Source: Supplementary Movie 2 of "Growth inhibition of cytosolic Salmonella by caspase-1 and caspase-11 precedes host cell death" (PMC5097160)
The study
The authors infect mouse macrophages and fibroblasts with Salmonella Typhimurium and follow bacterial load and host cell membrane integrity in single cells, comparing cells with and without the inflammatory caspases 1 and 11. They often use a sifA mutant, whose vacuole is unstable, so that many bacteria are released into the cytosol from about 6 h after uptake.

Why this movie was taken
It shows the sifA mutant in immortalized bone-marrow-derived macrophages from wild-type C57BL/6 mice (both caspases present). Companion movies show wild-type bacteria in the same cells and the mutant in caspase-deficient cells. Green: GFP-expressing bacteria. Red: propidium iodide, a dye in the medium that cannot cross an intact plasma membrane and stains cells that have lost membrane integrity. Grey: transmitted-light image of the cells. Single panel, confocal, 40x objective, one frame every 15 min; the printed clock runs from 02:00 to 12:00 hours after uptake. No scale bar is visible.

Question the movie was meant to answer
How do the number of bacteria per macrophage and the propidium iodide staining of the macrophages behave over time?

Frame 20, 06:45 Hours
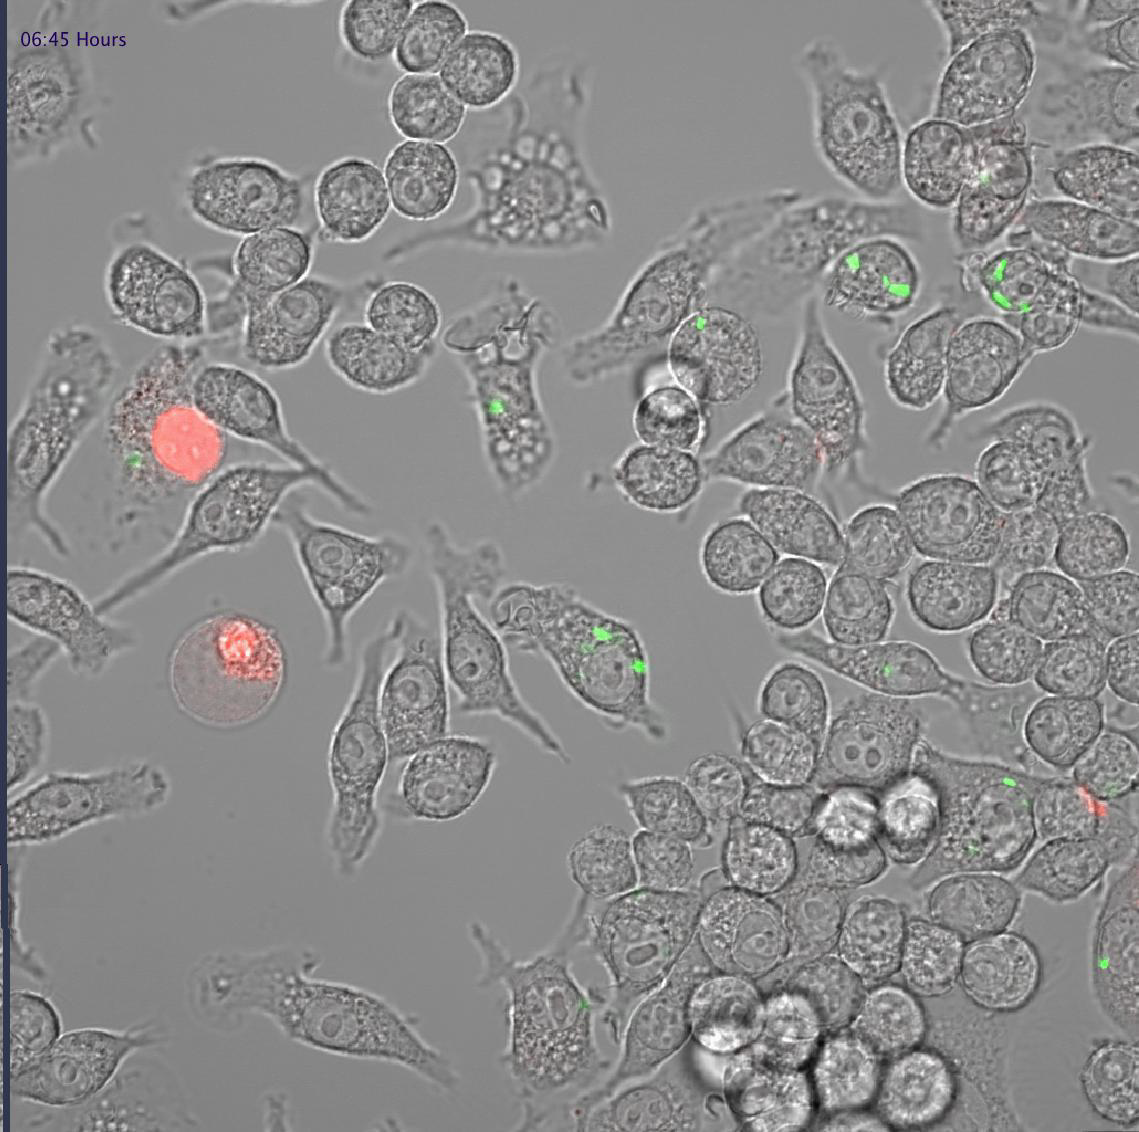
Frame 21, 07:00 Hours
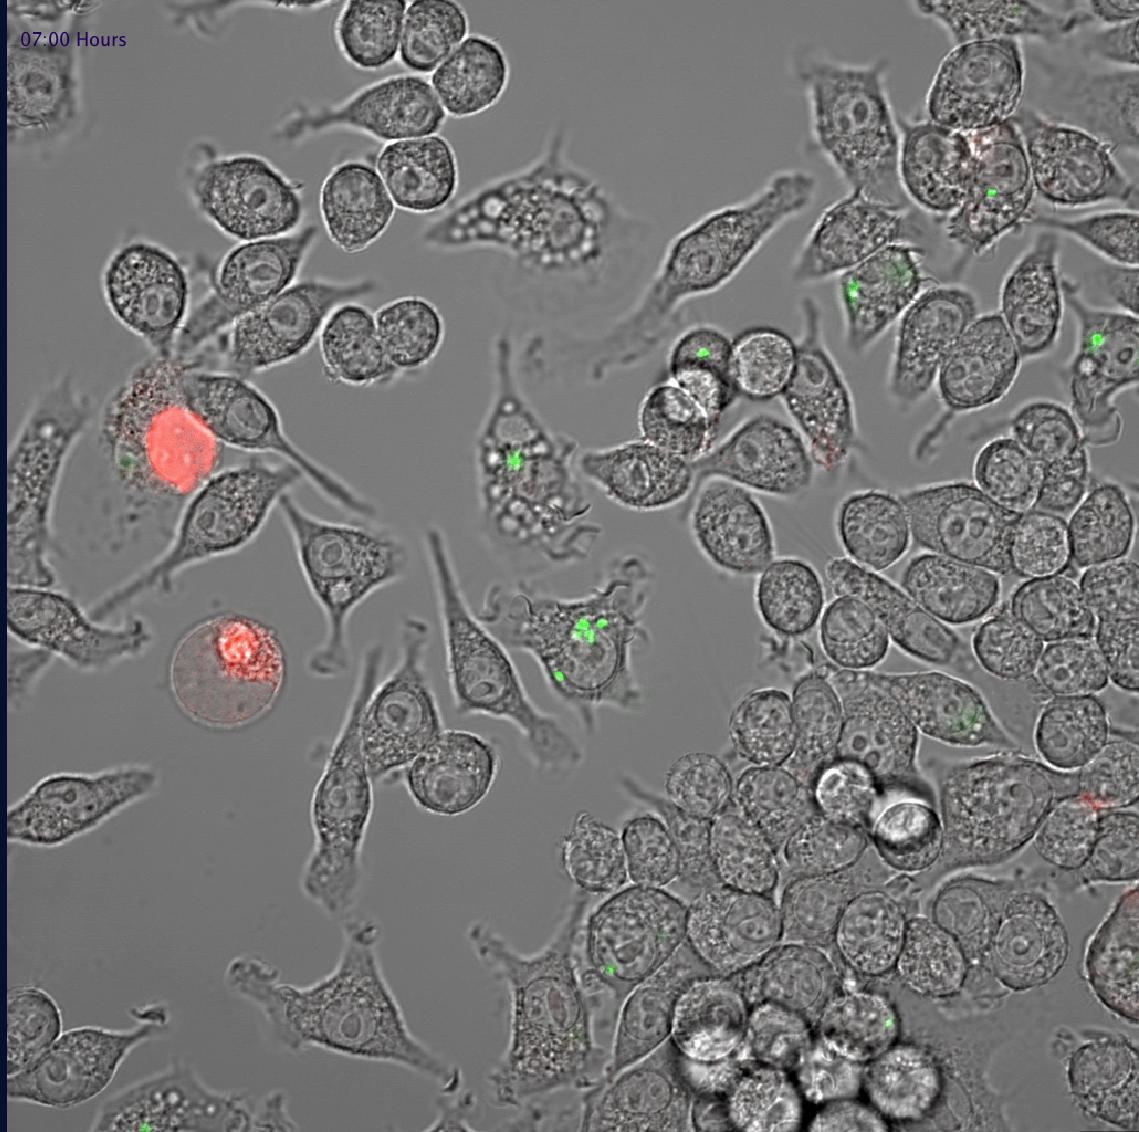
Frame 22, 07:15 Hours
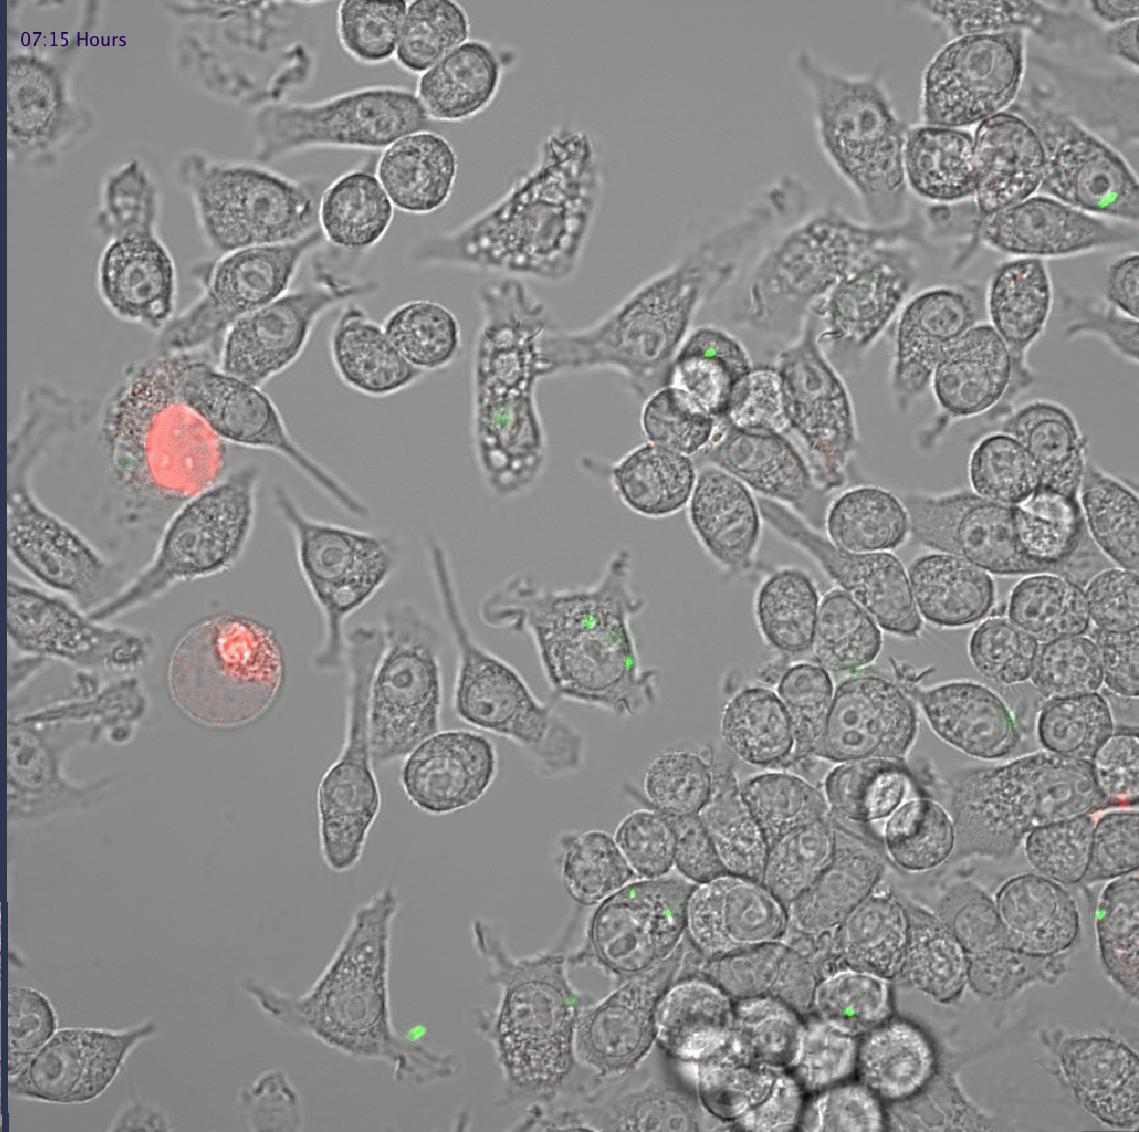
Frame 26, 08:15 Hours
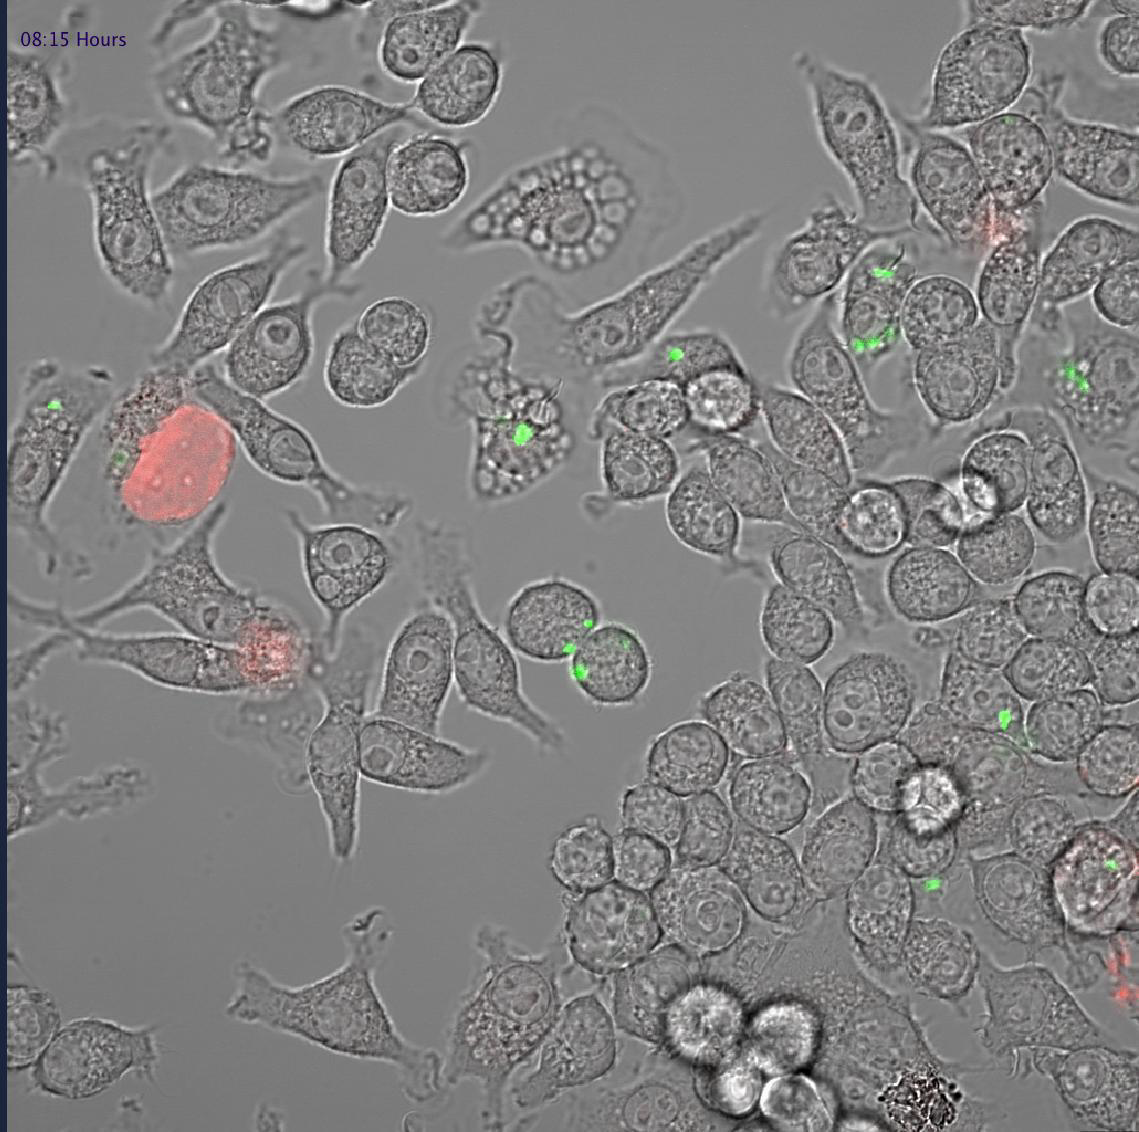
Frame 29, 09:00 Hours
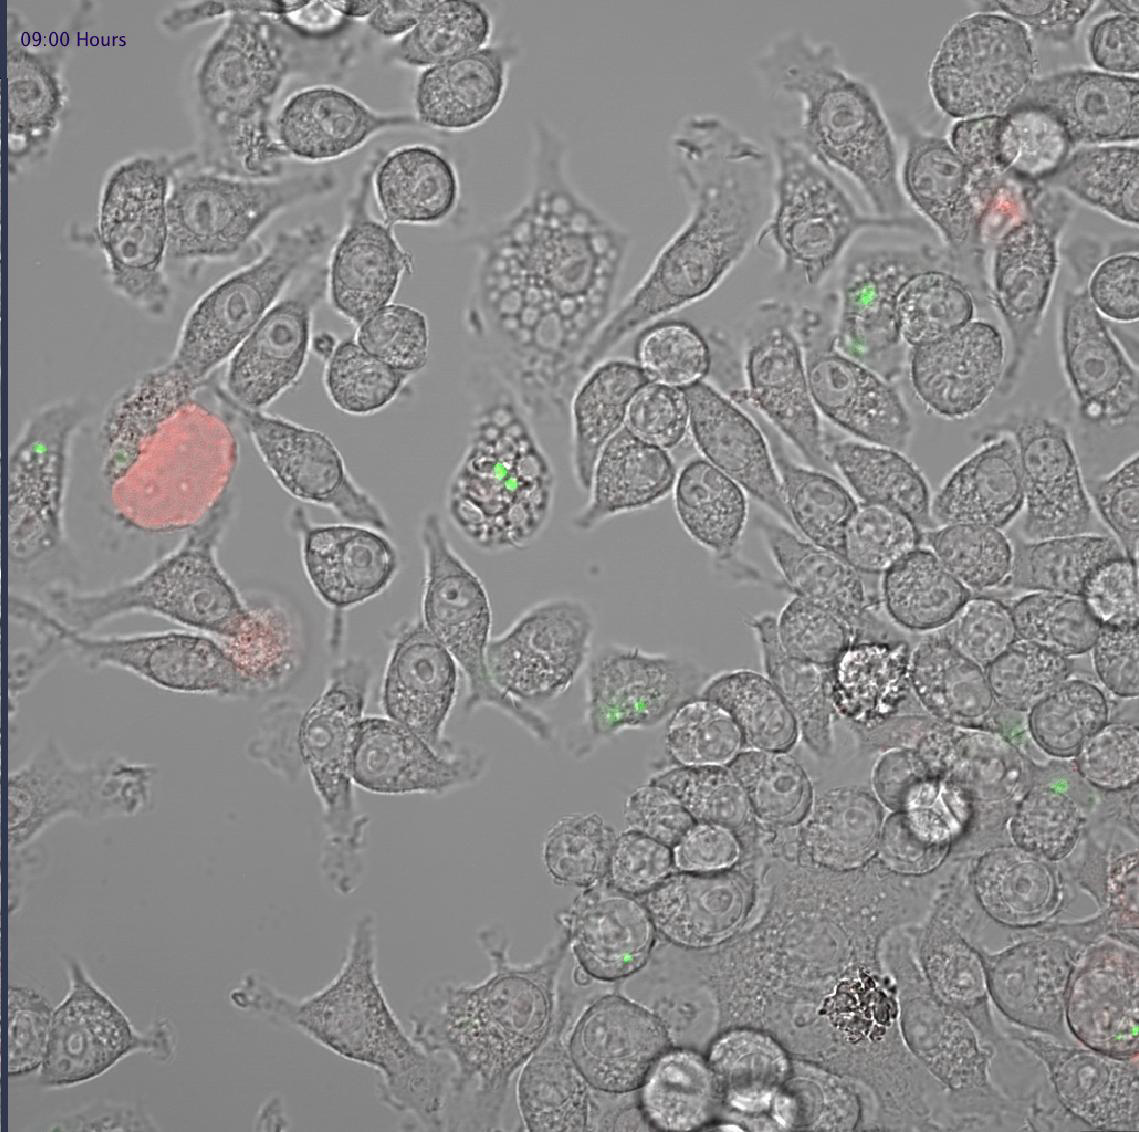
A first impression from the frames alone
A macrophage stays weakly propidium iodide-positive for about 5 h without completing lysis. Frames: diffuse and granular dye appears over this cell by about 06:45-08:00. It still rounds (08:15), re-spreads (08:30-09:00) and contracts (11:45). Weak nuclear patches appear from 10:30, far dimmer than in lysed nuclei. Established: gasdermin pores can be repaired by ESCRT, and some cells survive sublytic pore formation. Inference: this could be a sublytic, repaired or arrested leak in a living host, a state that a yes/no dye count would miss. Alternatively, the cell ate dye-labelled debris, since bright dye-positive material lay beside it from 06:00, and dye escaped from phagosomes to nucleic acids.

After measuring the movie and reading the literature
A faintly dye-stained macrophage stays active for hours
One moving macrophage stays faintly stained with a dead-cell dye for about five hours, but two of three companion movies show 40 long-lasting, shifting regions of the same faint stain, so it is most likely dye slowly taken in by living cells rather than a special half-burst state.

Untested first: no z-stack, endosome marker, calcein, uninfected or gasdermin D-deficient movie exists, so how the dye enters cannot be shown.

The observation holds for one cell. A large macrophage at the right edge, carrying a few bacteria, rises from a median of 1-4 display units (frames 18-25) to 8-11 (frames 36-41), against 0 in empty medium and a 90th percentile of 1-3 over other cells. It keeps changing shape: frame correlation 0.32, against 0.83-0.96 in three stable corpse regions. Real lysis looks different: the vacuolated macrophage jumps from 18 to 167 in 15 minutes, and lysed nuclei are 3-4 times brighter than their cytoplasm, against 1.1-1.7 here. Identity is uncertain before frame 25 and at frames 29-30.

The special-state reading fails mainly because the same signal is common elsewhere. A detector that recovers the target finds 19 persistent weak regions in the wild-type-bacteria movie and 21 in the caspase-11-deficient movie, medians 7-13 against 9 for the target, all with steps above the corpse rim, though one only marginally. One cell with no obvious bacteria inside was followed for 24 frames: bright granules, then diffuse stain and faint nucleoli, at 7-18 units, still crawling.

I infer slow loading of living phagocytes with dye. Three measurements limit this. In its own movie the target is the only living region of this kind. The caspase-1/11-deficient movie has none. And 17 of 40 regions never come near bright dye, so debris eating is not the general route, although the target lies beside debris in frames 19-28.

Gasdermin pores therefore remain possible. Reversible permeability is reported in THP-1 cells, and the empty caspase-1/11 movie would fit. But that movie starts without dead red material and its settings are unknown, caspase-1 remains in the caspase-11 mutant, and mouse macrophages stop moving when dye enters through gasdermin D pores, which this cell does not.

The paper scores a binary switch with dye always present. Faint red over living cells is visible in Fig. 3g but not discussed; Figs 1, 4, 5, 6 and Supplementary Figs 3 and 5 add no weak class. Searches found no direct match. The useful lesson is about scoring: abruptness and nuclear-to-cytoplasmic ratio separated the single weak cell from the lysed cells measured here.

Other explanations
1. Sublytic or repaired gasdermin pores (about 15%).
FOR: both caspases present; infected; diffuse dye rises while the cell stays active; 0 persistent regions in Casp1/11-/-; reversible permeability in THP-1.
AGAINST: 21 regions without caspase-11 (caspase-1 remains, so not decisive); one tracked cell with no obvious bacteria; mouse macrophages stop moving once an impermeant dye enters through gasdermin D pores. The Casp1/11-/- contrast is confounded: that movie starts with no dead red material, and dye and display settings are unknown. Needed test: Gsdmd-/- movie, not available.
2. Dye-positive material over or under the cell (about 6%).
FOR: adjacent debris, no z-stack.
AGAINST: signal follows the cell outline in frames 31-41 and shows nucleolar patches.
3. Autofluorescence, display rescaling or chroma compression (about 6%).
FOR: brightness steps between frames, coarse colour; the abundant weak red in two movies could partly be a display setting.
AGAINST: empty background stays 0.
4. Already dead or arrested (about 3%).
AGAINST: correlation 0.32 against 0.83-0.96.

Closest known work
Nearest opened: PMC5682879 (passages), single mouse macrophages, movement stops when an impermeant dye enters through gasdermin D pores, before lysis. Same: time-lapse dye entry. Different: this cell keeps changing shape for hours while weakly stained.
- PMC12501301 (passages): reversible gasdermin permeability in THP-1 after nigericin wash-out, PI flow cytometry. Different: no infection, no hours-long single-cell weak stain; pore shown biochemically.
- PMC6294780 (one passage): annexin V precedes PI-marked rupture by about 9-12 min.
- PMC8748731 (passages): pores open and close over tens of seconds; some cells survive.
- PMC11957546 (abstract in search only): inflammasomes restrict cytosolic Salmonella in human macrophages.
Searches for PI false positives, endocytic loading and labelled debris gave no direct match in the titles and openings shown. What is left as new: only a description of weak, slow PI signal in active macrophages in these movies, with no mechanism.

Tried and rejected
- Debris eating as the general route: rejected as sufficient, because 17 of 40 regions never approach bright dye. Debris met before frame 26 was not tracked.
- Nuclear exclusion at frame 25: partly a product of masking green; not relied on.
- Activity by fixed-point correlation is rough: a fourth dead region became unstable when neighbours crawled over it, medians 0.78 overall and as low as 0.26 in single steps.
- Region step size includes segmentation jitter and merging, and one region (576,496) in the wild-type-bacteria movie has a step of only 6.1 px and net 7 px, barely above the corpse rim at 5.8. The 40 are regions, not proven single cells, and viability was not tested otherwise.
- The left dead reference point fell off the nucleus in frames 23-24, so it was not used for scaling.
- Absolute levels between movies are limited by unknown display settings; tile shares are not per-cell counts.

